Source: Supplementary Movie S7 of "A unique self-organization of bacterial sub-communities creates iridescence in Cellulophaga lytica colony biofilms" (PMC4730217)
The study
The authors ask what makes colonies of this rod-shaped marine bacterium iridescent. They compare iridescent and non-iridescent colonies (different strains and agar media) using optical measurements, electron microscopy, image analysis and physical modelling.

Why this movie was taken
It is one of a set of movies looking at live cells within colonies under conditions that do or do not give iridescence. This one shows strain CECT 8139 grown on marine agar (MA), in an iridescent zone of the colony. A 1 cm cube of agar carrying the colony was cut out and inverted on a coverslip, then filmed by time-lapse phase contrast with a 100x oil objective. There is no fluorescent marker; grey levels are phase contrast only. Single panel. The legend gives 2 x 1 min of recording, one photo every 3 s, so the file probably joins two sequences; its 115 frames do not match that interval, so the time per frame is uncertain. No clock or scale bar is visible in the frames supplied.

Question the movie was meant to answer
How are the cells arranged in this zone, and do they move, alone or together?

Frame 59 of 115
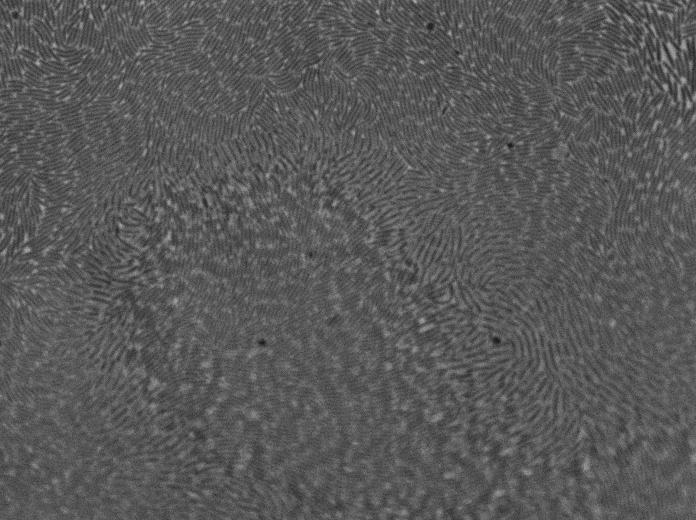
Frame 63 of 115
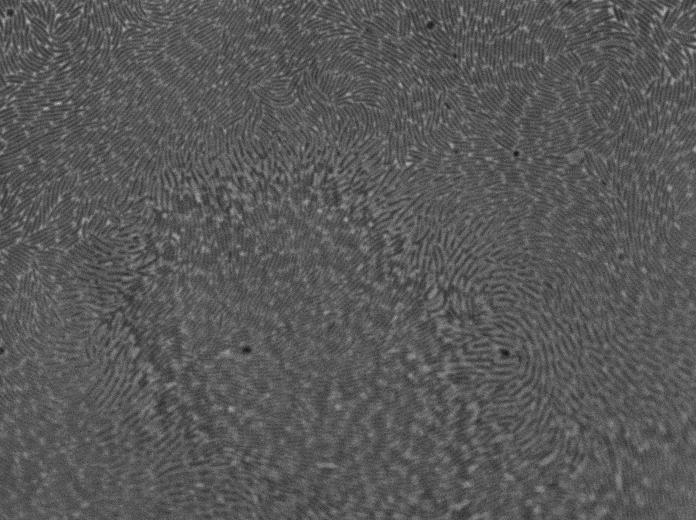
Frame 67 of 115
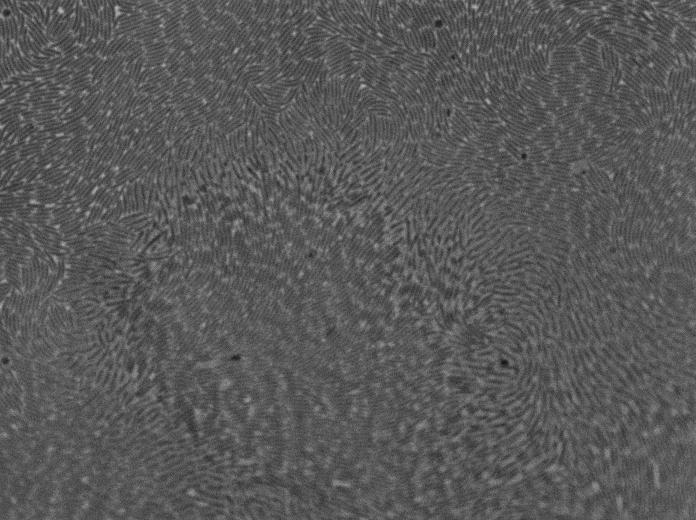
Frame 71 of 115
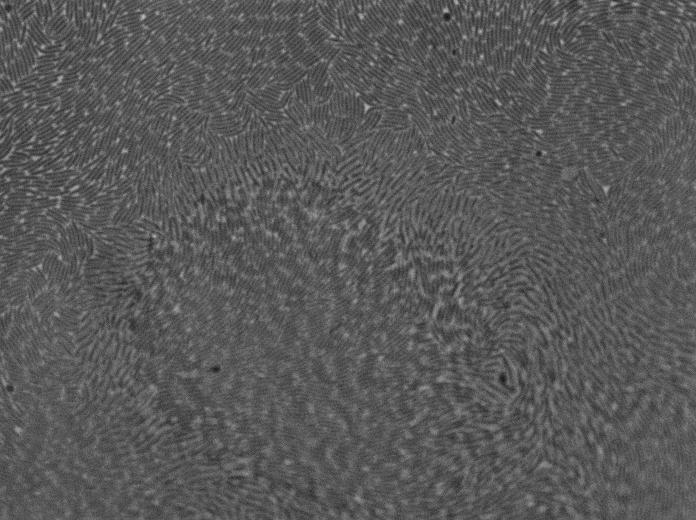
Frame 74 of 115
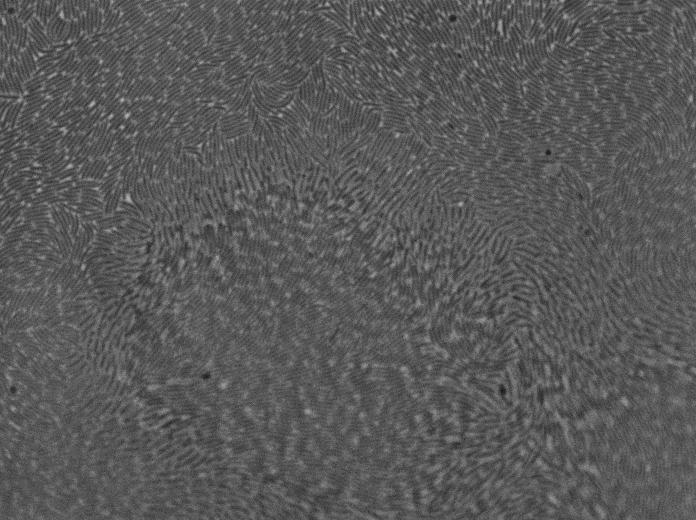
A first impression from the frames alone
The arch outline behaves like a moving height contour of the colony. The arch is drawn by a narrow band of strongly contrasted rods between a sharply seen layer and a blurred interior. This band migrates. It begins as a dome whose right leg drops to the comet-shaped defect, levels toward the right edge by about frames 80-92, and ends as a diagonal step, lower on the left and higher on the right. Sharp rods take over the upper left of the former arch while blur takes over the right. If the band marks where the layer crosses the focal plane, the colony's local depth is being redistributed along with the in-plane flow. Earlier notes treated the blur as a nuisance, but it may report changing thickness or relief, which matters to a structure whose colour depends on stacking.

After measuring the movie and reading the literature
A blur line sweeps through gliding iridescent bacteria
In one recording of a living iridescent colony, the border between sharply and poorly focused cells swings steadily across the field without being carried by the cells around it, so it is probably a depth contour, but slow tilting or settling of the sample explains its movement at least as well as any action of the cells.

Cellulophaga lytica owes its colour to rods stacked in close-packed planes, so the depth and tilt of that stack matter. The source paper studied the stack in fixed sections and used its live phase-contrast movies only to say that cells glide and are highly organized. The question is whether the blurred arch in Movie S7 reports live changes in the stack. The tests that would settle this, fixed beads or a z-stack, cannot be made from the file, and nothing here measures height.

The observation holds, as one event in one recording. After a splice, frames 59-115 show one field. A fine-to-coarse texture ratio separates a sharp zone, a band and a blurred interior. Two tracings agree that the band begins as a dome, is level at about frames 87-94 and ends as a diagonal. Blur leaves the left and takes the right while its total stays nearly steady until about frame 107.

Is the band carried by cells? On the right, no: it moves opposite to the cells beneath it in 31 of 36 frames, at about 4 px per frame. On the left the case is weaker: it moves the same way as the cells in 48 of 50 frames, only faster. The row spacing of the sharp zone is lost at the band and a peak near the same spacing returns inside it, which suggests one carpet seen at changing defocus. But the signal recovers little in absolute power, hardly at all on the left. One other movie of four, S8, has similar but nearly still nested rings; none of the four shows a sweep.

What moves the band is untested, and the best clue points to a passive cause. Its slope changes in a nearly straight line with time (r2 0.993), and a shift plus a tilt of the line explains 92% of its motion. A slowly tilting or settling agar cube, turned over onto glass, or fluid trapped beneath it would do this. Simple focus drift is unlikely, since focus was held automatically and the sides moved oppositely. A local repacking of the hexagonal stack could also make the wide-looking rows.

So a depth contour is likely (about 0.7), and redistribution of depth by the cells is possible but not favoured (about 0.2). The figures and passages read do not report it. The nearest result is layer formation by cell influx in Myxococcus. Imaging motile and non-motile cells with beads fixed to the glass would decide it.

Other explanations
1. Passive change of the gap (tilt or settling of the inverted 1 cm agar cube, fluid trapped under it): about 0.6 as the driver; it fits the contour reading. For: linear slope, 92% explained by shift plus slope; preparation. Against: residual shape also changes; top-zone sharpness had no trend; S9 and S10 maps stay steady (coarse r 0.994 and 0.922 at lag 30), though they are different samples at colony edges.
2. Active redistribution of depth by cells: about 0.2. For: cells glide strongly in this field. Against: the linear swing; weak frame-by-frame agreement on the right (r 0.12); absent from 4 of 4 other movies.
3. Uniform focus drift: below 0.1. Against: a shift alone explains 9%; autofocus system. It may add to the late fall in blurred area after about frame 107.
4. A real domain or layer edge carried by cells: about 0.15. For: the left side moves with the cells. Against: the right side, 31 of 36 frames opposite.
5. A repacking front, for example a rotated hexagonal stack: about 0.15. For: row-spacing ratio about 1.7, near the square root of 3. Defocus can imitate it.
6. Tracing artefact: below 0.03 (two methods, visible by eye).

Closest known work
Nearest opened: PMC11754464 (Myxococcus xanthus): influx of gliding cells at topological defects forms second layers and changes local volume. Same: in-plane motion altering thickness. Differs: counted layers in thin colonies, minutes. Left as new: a depth-contour-like band swinging through an iridescent multilayer and decoupled from local cell motion on one side.
Also opened: PMC3531331, C. lytica gliding, moving clusters, glitter forming over 50 min, several layers mentioned; no depth contour in passages read. PMC10425352, C. lytica biofilms ordered through 15-60 um thickness; passages read give no live relief. PMC12376047, confocal slices through a 24 um high mixed colony; no moving relief in passages read. PMC7918930, F. johnsoniae layers and upward protrusions in sections.
Seen in search only: PMC7784876.

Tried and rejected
Frames 2-58 as a same-field control: a different, uniformly blurred field. Fixed spot near (311,255) as coverslip marker: seemingly at the same relative place in S8, so likely camera dust; the direct check failed with a script error. Dark spots as tracers: one strong spot stayed in low-sharpness surroundings throughout and its late steps jump; weaker ones ambiguous. S8 ring speed: peak finding too noisy. Sharpness-map correlation as evidence of moving relief: S6, S8 and the main movie are alike (0.70-0.71), yet only the main movie has a clear sweep, so it mostly reflects texture turnover. Real widening of cells at the band: not accepted. First draft's claim of the same packing on both sides: narrowed after a check.

